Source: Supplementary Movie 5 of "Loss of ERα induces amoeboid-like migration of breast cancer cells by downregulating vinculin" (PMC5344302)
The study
The authors compare human MCF-7 breast cancer cells with and without ERα (deleted with CRISPR/Cas9), some also treated with the matrix metalloproteinase inhibitor GM6001, and examine cell shape and movement in a 3D matrix.

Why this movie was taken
It is one of a set of example movies used to sort MCF-7 cells by the behaviour of their edge. Cells were embedded in Matrigel overnight and filmed with a HoloMonitor M4 phase holographic microscope, 40x objective. There is no fluorescent marker; grey level reflects the optical phase shift, so brighter generally means optically thicker or denser. Matrigel with 10% serum was placed to the right of the field as a chemoattractant. Single panel. The methods give one image every 2 min, played at 15 frames per second; no clock is printed. Scale bar 44.3 µm, with ticks about every 11 µm. Which MCF-7 population this cell belongs to is not stated.

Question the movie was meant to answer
How do the outline and edge of this cell behave over time in the 3D matrix, and does the cell change position?

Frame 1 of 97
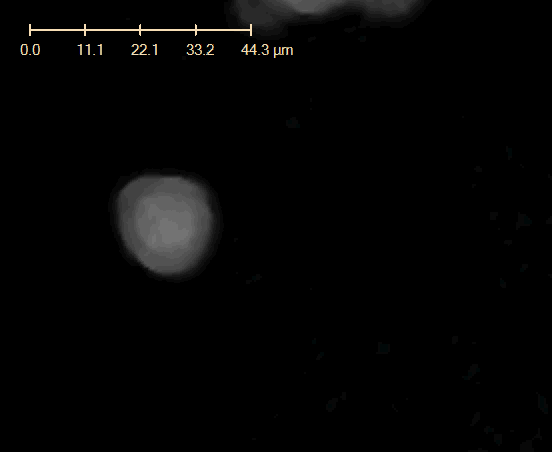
A single MCF-7 cell, derived from a luminal, ERα-positive breast cancer line, sits in Matrigel, a basement-membrane gel of mainly laminin and collagen IV. Its outline is set by the actomyosin cortex under the plasma membrane, by pressure from the cytoplasm, and by integrin grip on the gel. In other cells moving through 3D matrices, the edge either advances by actin polymerisation, as protrusions that usually need adhesion and often matrix digestion by metalloproteinases, or swells as blebs where membrane detaches from a contractile cortex and pressure drives it out. ERα could shift this balance through genes for adhesion and cytoskeletal control. The film tests which edge behaviour this cell uses and whether it moves, with serum offered to one side; its ERα status and any inhibitor treatment are not given.

At the start the cell is compact and nearly round, about 19 µm across, with no bleb, lamella or long process, so cortical tension seems to dominate over spreading. It is optically thickest near the centre, probably where the nucleus and deepest cytoplasm lie, and thinner along one flank, where the margin is slightly flattened and cornered. That asymmetry could be an early protrusion or local confinement by gel; one frame cannot show polarity or movement. Another cell or small cluster lies well apart, so this cell appears to have no neighbour contact.

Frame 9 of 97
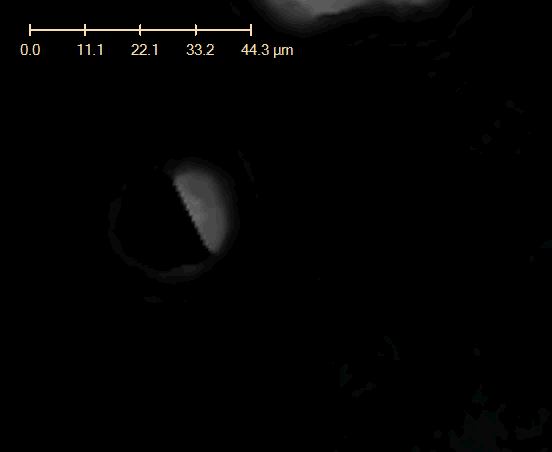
The cell is blebbing: its edge repeatedly throws out short, rounded bulges that shift around the perimeter instead of building one stable front. A broad, optically thin bulge first rises on the side facing the neighbouring cells, where the margin was already thin at the start. Within 2 min it is gone and the opposite margin is swollen; 2 min later a bulge stands out toward the serum. Bulges then appear on the flank opposite the serum, and later another forms away from the neighbours. Each is about 3–5 µm deep and thinner than the body, as expected if fluid cytoplasm fills membrane that has come off the cortex. Actomyosin contraction probably supplies the pressure, and cortex re-forming under the membrane would pull each bulge back; in other cells blebs grow within tens of seconds (PMC9337749), so 2-min sampling would show each only once or twice. Short actin-driven lobes remain possible.

The body stays round. It jumps about 4 µm away from the neighbours' side early on and returns, but the neighbours jump with it, so this is field drift and blebbing has not yet produced clear migration. The dark half now is a phase-reconstruction error, not lost cytoplasm.

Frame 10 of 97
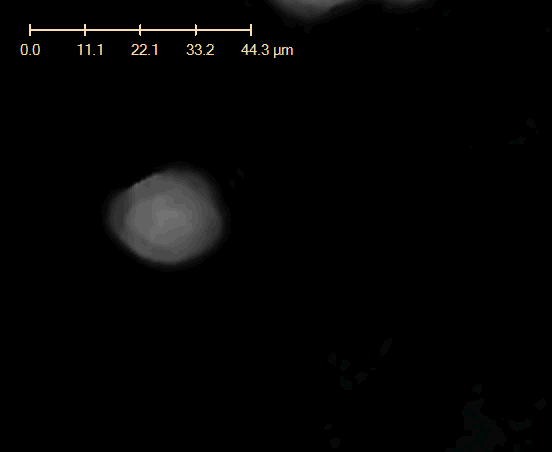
The cell keeps blebbing without settling on a front. A shallow, optically thin bulge about 3–4 µm deep now stands out on the flank opposite the serum, while the margin away from the neighbours, which carried a thin swelling a few minutes ago, is smooth and backed by thick cytoplasm. The low optical thickness of the new bulge fits cytoplasm pushed into it while the dense core, probably including the nucleus, stays in the body. The smoothing of the earlier site fits cortex rebuilding and contracting there, although neither actin nor myosin is visible. That margin also sits about 2 µm closer to the neighbours' side than 2 min ago, but the neighbours shift by the same 2 µm, so that step is drift rather than retraction.

The whole body is readable again with its thick centre intact, confirming that the dark half was a reconstruction failure; the straight, jagged margin beside the new bulge is probably a remnant of it, so the bulge's neck cannot be judged. Nothing here shows migration.

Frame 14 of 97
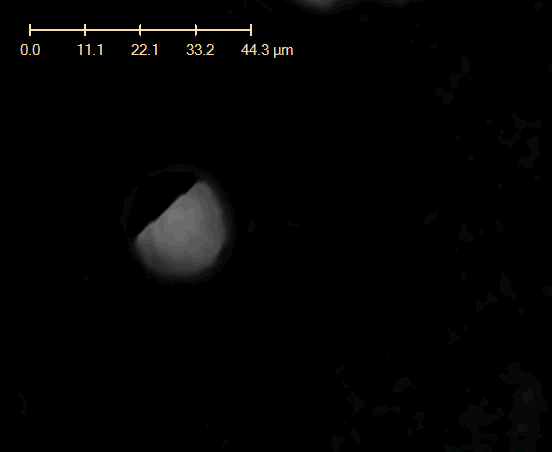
The cell is still blebbing, and the active site keeps moving round its edge. The bulge opposite the serum is largely drawn in within 2 min. At the next time point a broad, optically thin bulge about 3 µm deep stands out on the side away from the neighbours; 2 min later it has gone, and the serum-facing flank is thin and swollen. By now the margin away from the neighbours has pushed out again by about 3 µm. Its return near the recent site could mean that the freshly rebuilt cortex there is still weakly attached, though chance or softer gel would also explain it.

The body stays rounded, so contraction seems to be spent on local bulges rather than a stable front. The cell sits about 2 µm nearer the serum, but the neighbours shift similarly in that direction, so drift could explain it. The missing sector is another reconstruction failure, with a faint rim still tracing the intact edge.

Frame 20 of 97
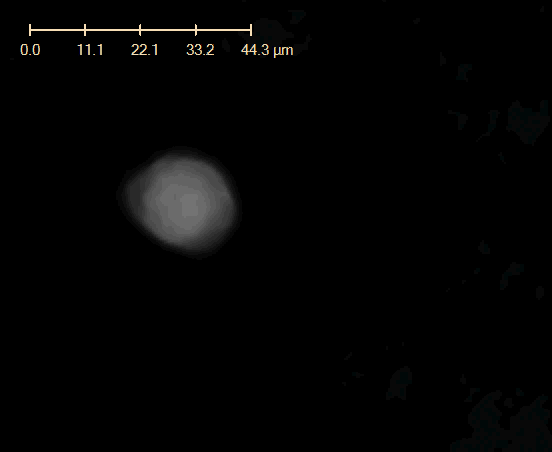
The cell goes on blebbing, now mostly by relocating its active site. A small bulge on the neighbour-facing side gives way within 2 min to one about 4 µm deep on the opposite side. That too is gone by the next time point, as a bulge about 5 µm deep swells toward the neighbours. Over the following 4 min this activity shifts round toward the serum-facing shoulder, looking first very thin, then optically thicker, as if more cytoplasm has entered. In other blebbing cells, contraction of the cortex re-forming under one bleb can drive the next one (PMC9337749), which could move activity along the edge; unrelated blebs would look the same at 2-min sampling.

By the current frame that shoulder has rounded up and a thin, 4 µm bulge stands out on the flank opposite the serum, so neither the gradient nor a lasting weak site seems to fix a front. The body lies about 3 µm nearer the neighbours' side than 6 min ago, but the neighbours have slipped out of the field by a similar amount, so this shift is mostly drift.

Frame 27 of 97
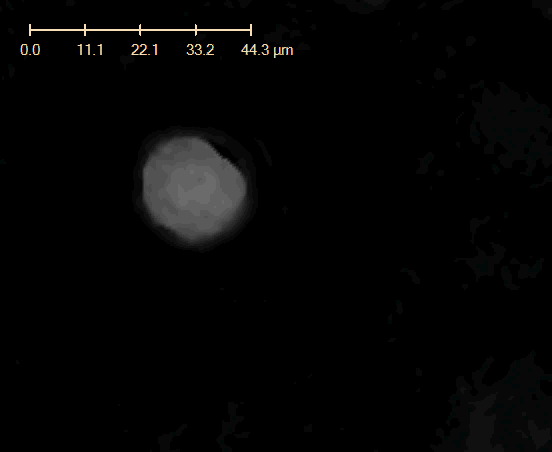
The cell is still blebbing, and for a few minutes the active site seems to creep round the cortex rather than jump. The thin bulge opposite the serum persists for 2 min. By the next time point that flank has smoothed, and a compact bulge about 4 µm deep stands out just beside it. This adds some support to one bleb giving rise to the next along the edge, though two unrelated adjacent blebs would look the same. The new bulge is then largely drawn in within 2 min.

The cell next becomes nearly round, with only a shallow, thin swelling further along the same side. That could be a lull in contraction, or blebs missed between samples.

No front forms. An object at the field edge, most likely the tip of the neighbouring cluster back in view, serves as a reference: the body steps about 2 µm toward it within 2 min, but it recedes about 1.5 µm in the same interval, so drift is likelier than migration. The cluster's tip also slides toward the serum faster than the cell, so it is a moving reference in that direction. The missing sector is again a reconstruction failure.

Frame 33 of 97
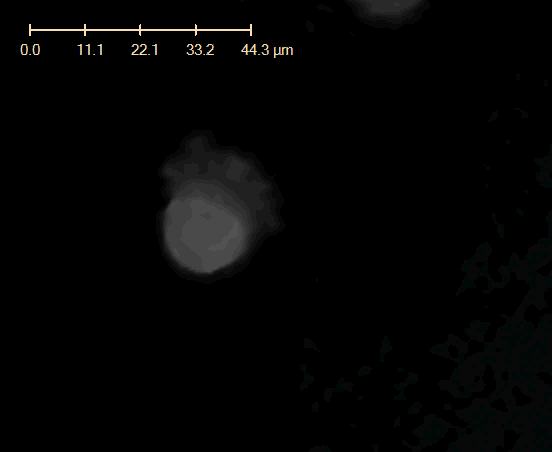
The cell switches its edge behaviour: discrete blebs fade and a broad, thin sheet grows from one side. The body first rounds up with only shallow fringes. Then a wedge extends toward the serum, a second peak rises on the adjoining side, and over the next 4 min these merge into a ragged fan reaching up to about 12 µm from the body. Its pointed tips and persistence through successive samples fit actin-driven spreading better than single pressure-driven blebs, probably with Rac and Arp2/3 activity overtaking cortical contraction. Merged blebs remain possible without an actin marker.

The dense body shrinks from about 18 to 16 µm and gives up roughly a third of its summed optical signal, while the signal of body and sheet together falls by only about 6%. Cytoplasm is therefore moving into the sheet rather than leaking away, though grey level is not a calibrated mass. This is the first sustained front, spanning the serum-facing quadrant without pointing straight at the serum. The body ends about 9 µm back from the sheet's side, but the field-edge object moves about 4 µm the same way; the rest may be the body recoiling as its edge advances, or reshaping, so migration is not shown.

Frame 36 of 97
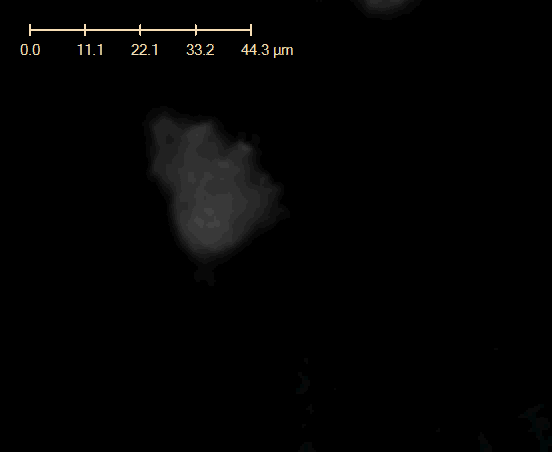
The cell is now polarising: the thin sheet is becoming a broad front continuous with a tapering rear. Over 6 min the sharp boundary of the dense body disappears, mostly in the first 2 min, while the sheet becomes optically thicker. Cytoplasm is therefore probably flowing into it as the cell flattens. The cell's summed optical signal dips by about 30% for two noisy samples and then returns to about 90% of its earlier value, so the abrupt dimming is partly reconstruction and bulk leakage from a damaged cell is unlikely, though viability is untested. By the end the cell is a wedge about 30 µm long, with several blunt peaks along its front, which supports sustained actin-driven spreading.

The rear becomes narrower, and a faint fragment lies about 3 µm behind it, possibly a retraction fibre still gripping the gel. Front and rear both advance about 4 µm at right angles to the serum direction, while an object at the field edge moves about 2 µm the same way. That leaves perhaps 2 µm of true displacement, too little to call migration. The front still spans the serum-facing side, but the cell's long axis does not point toward serum.

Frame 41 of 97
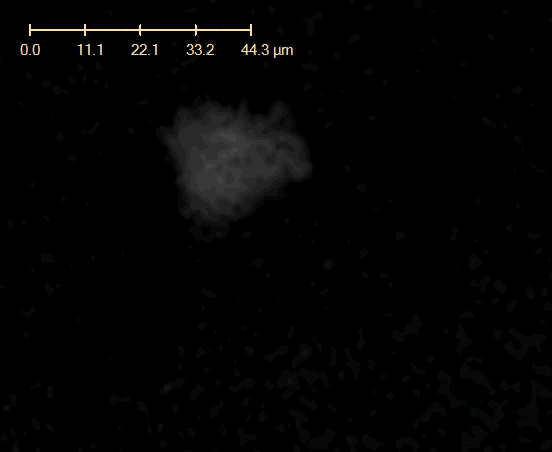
The cell draws its body into the space its sheet opened, losing the wedge shape, then builds a new protrusion on its serum-facing side. Over the first 4 min the narrow rear advances by about 6 µm while the peaked front edge barely moves against the field-edge object, and the two merge into a compact, four-cornered body with a thicker centre. Rear contraction probably pushes cytoplasm, and perhaps the nucleus, forward into a front held by adhesion or gel. The wedge was therefore brief, but its front was not simply withdrawn.

A small point toward the serum then becomes a thin lobe about 6 µm long; over the next 4 min it broadens and persists. Continued growth through several samples fits actin-driven protrusion better than a brief bleb, though adjoining blebs could merge similarly. A thin bulge about 7 µm deep appears at the old rear and is largely gone 2 min later, more like a bleb, so both edge behaviours may coexist. The raggedness now is unreliable because noise fills the field.

The body ends about 6 µm nearer the object's side and 3 µm nearer the serum. The object recedes about 1.5 µm over the first 4 min and then leaves view, so drift explains part of this; the unequal movement of front and rear is real.

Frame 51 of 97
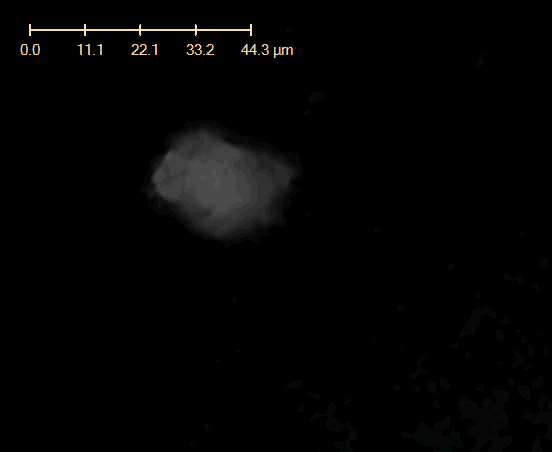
The cell backs away from the field-edge object and returns to mostly bleb-like edge activity. Over the first 6 min the serum-facing lobe shortens and merges into the body, so it did not become a lasting front. In the next 6 min the body moves about 6 µm away from the object while the object stays almost still, so drift explains little of this. In the last 2 min of that move the object-facing margin draws in by about 5 µm and a thin taper stretches opposite the serum, as if contraction on one side shifts cytoplasm toward the others. The body becomes more compact and its centre optically thicker, although focus could add to the brightening.

That taper is gone in 2 min, when a thin bulge about 6 µm deep stands out on the flank away from the object. At the next sample that site is smooth and a thin lobe lies beside it, toward the side opposite the serum; 2 min later the first site has swollen again, and a rounded, thicker knob has formed opposite the serum. Recurrence at the first site fits several blebs at weak cortex better than one travelling bleb. The knob persists now, and a thin taper again points toward the serum, so protrusive spreading may coexist with blebbing.

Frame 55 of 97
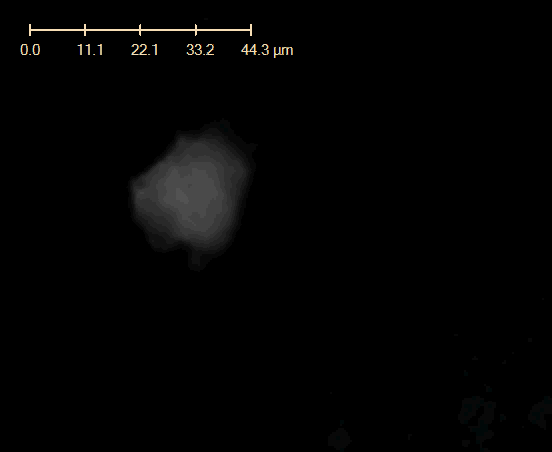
The cell goes on blebbing, and for about 6 min its activity concentrates on the flank opposite the serum. Within the first 2 min both the thick knob and the serum-pointing taper disappear into a smoother, compact body, so the taper was too short-lived to support sustained actin-driven spreading. Two lobes then swell side by side opposite the serum, separated by a cleft where membrane is probably still held to cortex, or pressed by gel. One shortens and rounds while the other reaches about 7 µm beyond the dense core as a thin lobe. That lobe then thickens into a blunt corner and the cleft straightens, consistent with cytoplasm entering and cortex rebuilding. Persistence through three samples could equally reflect successive blebs or a short actin-supported protrusion.

A thin finger about 4 µm long now appears on the adjoining side, perhaps a small bleb or a filopodium-like process. The dense core ends about 5 µm farther from the serum, partly through this reshaping; without a reliable reference, drift remains possible and migration unproven.

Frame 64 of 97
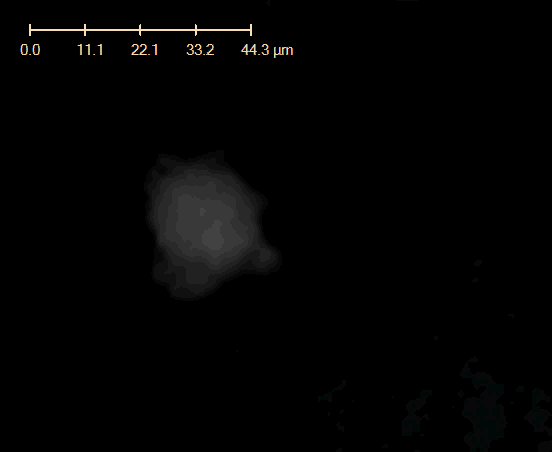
The cell shifts its protrusive activity between roughly opposite ends, still without holding a front. Within 4 min, the thin finger's side gives way to a broad lobe, stretching the cell to about 30 µm. The lobe persists for another 2 min, then shrinks to a taper as a smaller lobe rises at the far end, on the side opposite the serum. Contraction at one end may push cytoplasm toward weaker cortex at the other, though independent protrusions would look similar. The first lobe then disappears, while the second thickens and splits into blunt points over about 4 min, perhaps with some actin support.

In the final 2 min that lobe largely draws in. A thin, broad lobe returns near the first end, and a narrow-based knob about 4 µm long, probably a bleb, points obliquely toward the serum.

The body ends about 6 µm farther from the field-edge object and 3 µm nearer the serum. The object enters view and moves about 1 µm the same way, then returns to its earlier position while the body stays about 2.5 µm farther off, and it leaves view before the body steps away again. Part of the shift is therefore real displacement away from the object, though reshaping contributes.

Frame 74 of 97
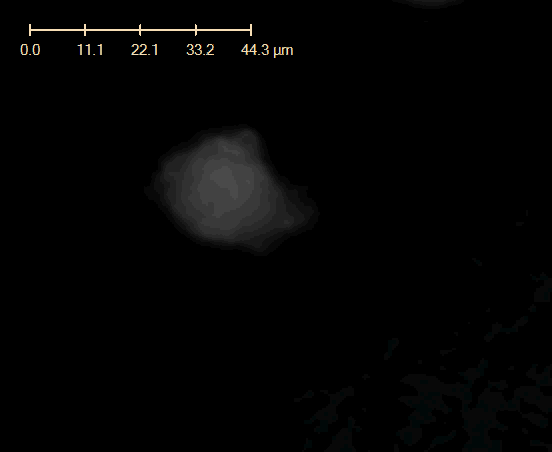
The cell keeps relocating its protrusions, and its body again follows one. Within 2 min the serum-side knob merges into a rounded, thicker corner as a compact knob forms on the opposite flank. A thin lobe about 8 µm deep then swells from the side away from the field-edge object. At the next sample it has shifted toward the flank opposite the serum and thickened, and 2 min later it is gone, consistent with a large bleb filling and retracting or a short actin-driven lobe. The cell broadens to about 31 µm, with corners both toward and opposite the serum.

A thin bulge about 6 µm deep then rises toward the field-edge object. It thickens within 2 min, probably as cytoplasm enters. Over the last 8 min the body follows by roughly 8 µm, also shifting slightly toward the serum, while the object stays in view and recedes by less than 1 µm. Field drift therefore explains this step poorly, and it is true displacement relative to the object, although reshaping or movement of the object could contribute. A thin wedge now points obliquely toward the serum; its persistence is untested.

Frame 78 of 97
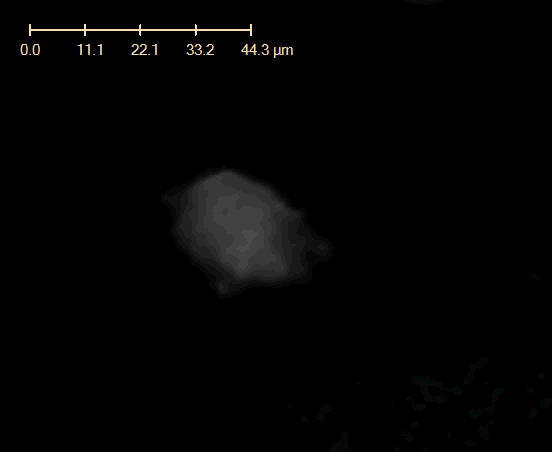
The cell moves its body into the space its protrusions have just opened, this time away from the field-edge object. Within 2 min the serum-pointing wedge merges into the body, so it was not a lasting front. A thin bulge rises on the side away from the object and by the next sample is a broad lobe about 8 µm deep, shifted toward the flank opposite the serum. Over the next 4 min the opposite edge draws in by about 9 µm while the lobe's outer margin barely moves and its base thickens. Rear contraction probably drives cytoplasm and nucleus into the lobe, held in place by adhesion or gel.

The dense core shifts about 7 µm, with the object nearly still or receding slightly the other way, so drift explains this poorly. It largely reverses the previous step, however, suggesting exploratory movement rather than persistent migration. A thin finger remains near the old lobe, possibly its remnant, while a small knob, probably a bleb, projects toward the serum.

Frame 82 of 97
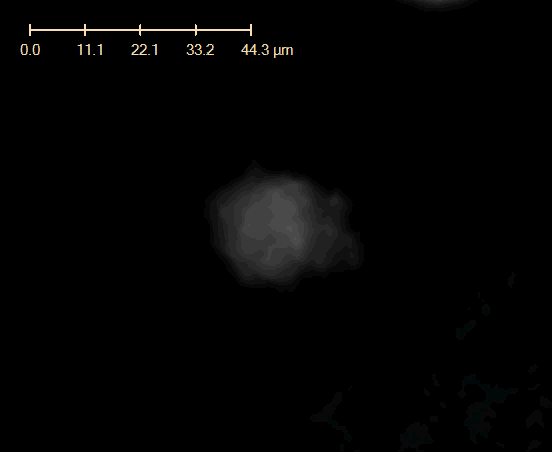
The cell now stretches along the serum axis and draws its body into the new front, the clearest step toward serum so far. Within 2 min both the thin finger and the serum-facing knob merge into a smoother body, fitting brief blebs. Thin corners then form on several sides at once. By the next time point a tapered, optically thin lobe has grown about 5 µm toward the serum, while the opposite end stays pointed, making a spindle about 36 µm long. In the last 2 min that rear draws in by roughly 6 µm, the front holds, and its lobe broadens into two blunt points, probably with actin support and adhesion.

As before, rear contraction could push cytoplasm and nucleus forward. The dense core ends about 6 µm nearer the serum. The field-edge object also shifts slightly that way, so drift may contribute, but the unequal movement of the two ends requires real reshaping. One step does not establish chemotaxis.

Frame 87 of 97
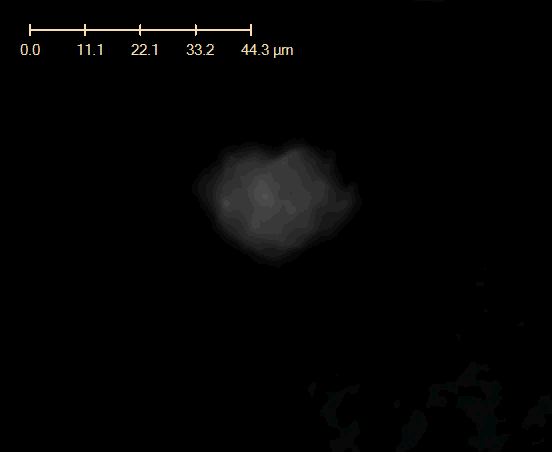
The cell abandons its serum-facing front and spends the next minutes pushing at right angles, toward the field-edge object. The two-pointed lobe shortens within 2 min and is gone by the next time point, so the actin support and adhesion I proposed there were at best short-lived. A thin bulge about 6 µm deep, probably a bleb, then rises toward the object and has gone 2 min later, while the serum-side flank swells again. Over these first 6 min the core moves about 3 µm toward the object although the object itself shifts about 1 µm in the opposite sense, so this step is real.

A broader thin lobe next returns near that bulge's site, and in the last 2 min it shortens and thickens, probably as cytoplasm enters and cortex re-forms. The opposite edge draws in by about 4 µm over the last 4 min, but the object recedes by more than 2 µm in the same sense, so much of that apparent rear retraction is drift. The cell is now broad, about 32 µm, with corners toward and opposite the serum. It keeps most of its earlier step toward serum but does not extend it, which argues against persistent chemotaxis.

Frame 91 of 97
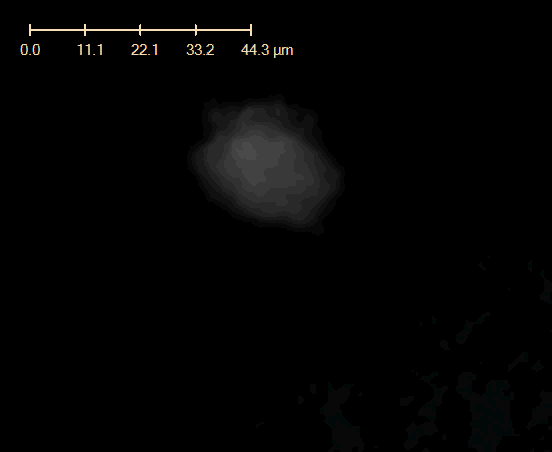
The cell keeps moving toward the field-edge object, adding to its last step instead of reversing it. Within 2 min the serum-facing corner is gone and a thin lobe about 5 µm deep swells on the shoulder between serum and object. The cell then rounds up, and over 4 min its opposite edge draws in by roughly 6 µm while the leading margin advances only slightly. This again fits rear contraction driving cytoplasm, and probably the nucleus, into newly opened space. The object is still in view when the rear has retracted, no farther out than at the start of this interval, so drift explains little of that step.

A short finger toward the serum lasts only one sample. In the final 2 min a broad, ragged fringe about 5 µm deep appears on the object-facing side, either adjoining blebs or an actin-supported sheet; its persistence is untested. The object now slips out of view, so drift may contribute to this last shift. The core ends 1–2 µm farther from serum, so this directional run still does not support chemotaxis.

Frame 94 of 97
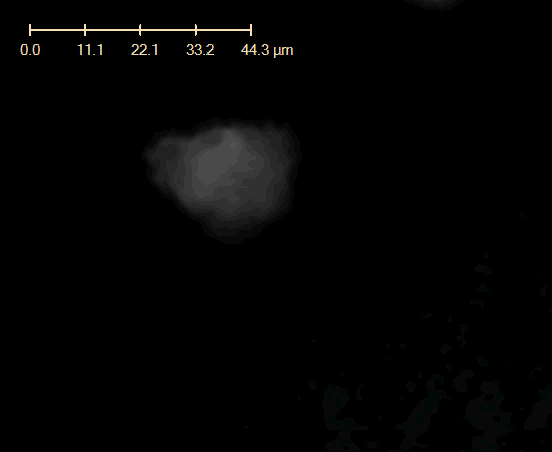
The cell ends its run toward the field-edge object and moves its body away from the serum. Within 2 min the ragged fringe is replaced by a smoother margin with optically thick cytoplasm close behind it, so the fringe was not a lasting sheet. A short point appears at the opposite end and blunts by the next sample. By then a lobe about 6 µm deep has swollen on the shoulder between the object and the side opposite the serum, while the cell tapers toward the serum.

The fast change comes in the last 2 min. That lobe disappears, a thinner one about 6 µm deep stands out opposite the serum, and the serum-side taper draws in by about 8 µm. Rear contraction probably squeezes cytoplasm, and perhaps the nucleus, into the new space; whether the lobe travelled round or re-formed is unclear. The core moves 3–4 µm away from serum in this step and about 8 µm over 6 min, while the object, back in view for the last two samples, shifts less than 1 µm that way over the final step, so drift explains little of that step. This further weakens the case for chemotaxis. The object's return to nearly its earlier place while the body stays more than 10 µm closer shows that the run toward it was mostly real.

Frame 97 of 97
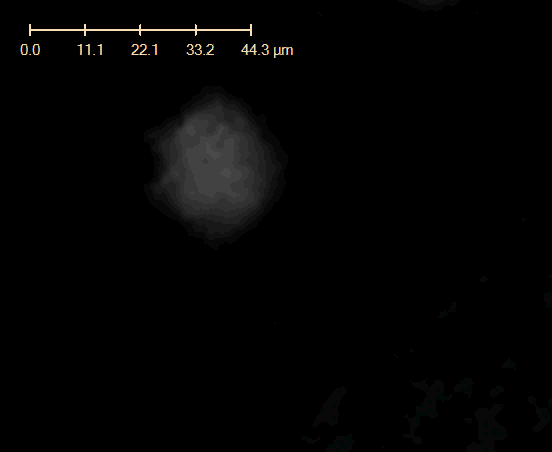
The cell ends as it has behaved throughout, redistributing protrusions round its edge rather than holding a front. Within 2 min the thin lobe opposite the serum largely draws in, so the last step away from serum is not extended. Two lobes rise on the object-facing side with a cleft between them, where cortex or gel probably restrains the membrane. By the next sample the cleft has filled and only a thin knob remains on the serum-side shoulder, consistent with a bleb retracting. In the last 2 min that knob disappears as a thin peak extends about 3 µm toward the object and two short points, perhaps small blebs or actin-supported tips, appear opposite the serum.

The dense core broadens and evens out, suggesting spreading cytoplasm, although focus could contribute. It shifts less than 2 µm while the object barely moves. Over about 3 h the cell shows mixed bleb-like and broader lobes, with real but local, reversing displacement and no sustained movement toward serum; its ERα status remains undetermined.

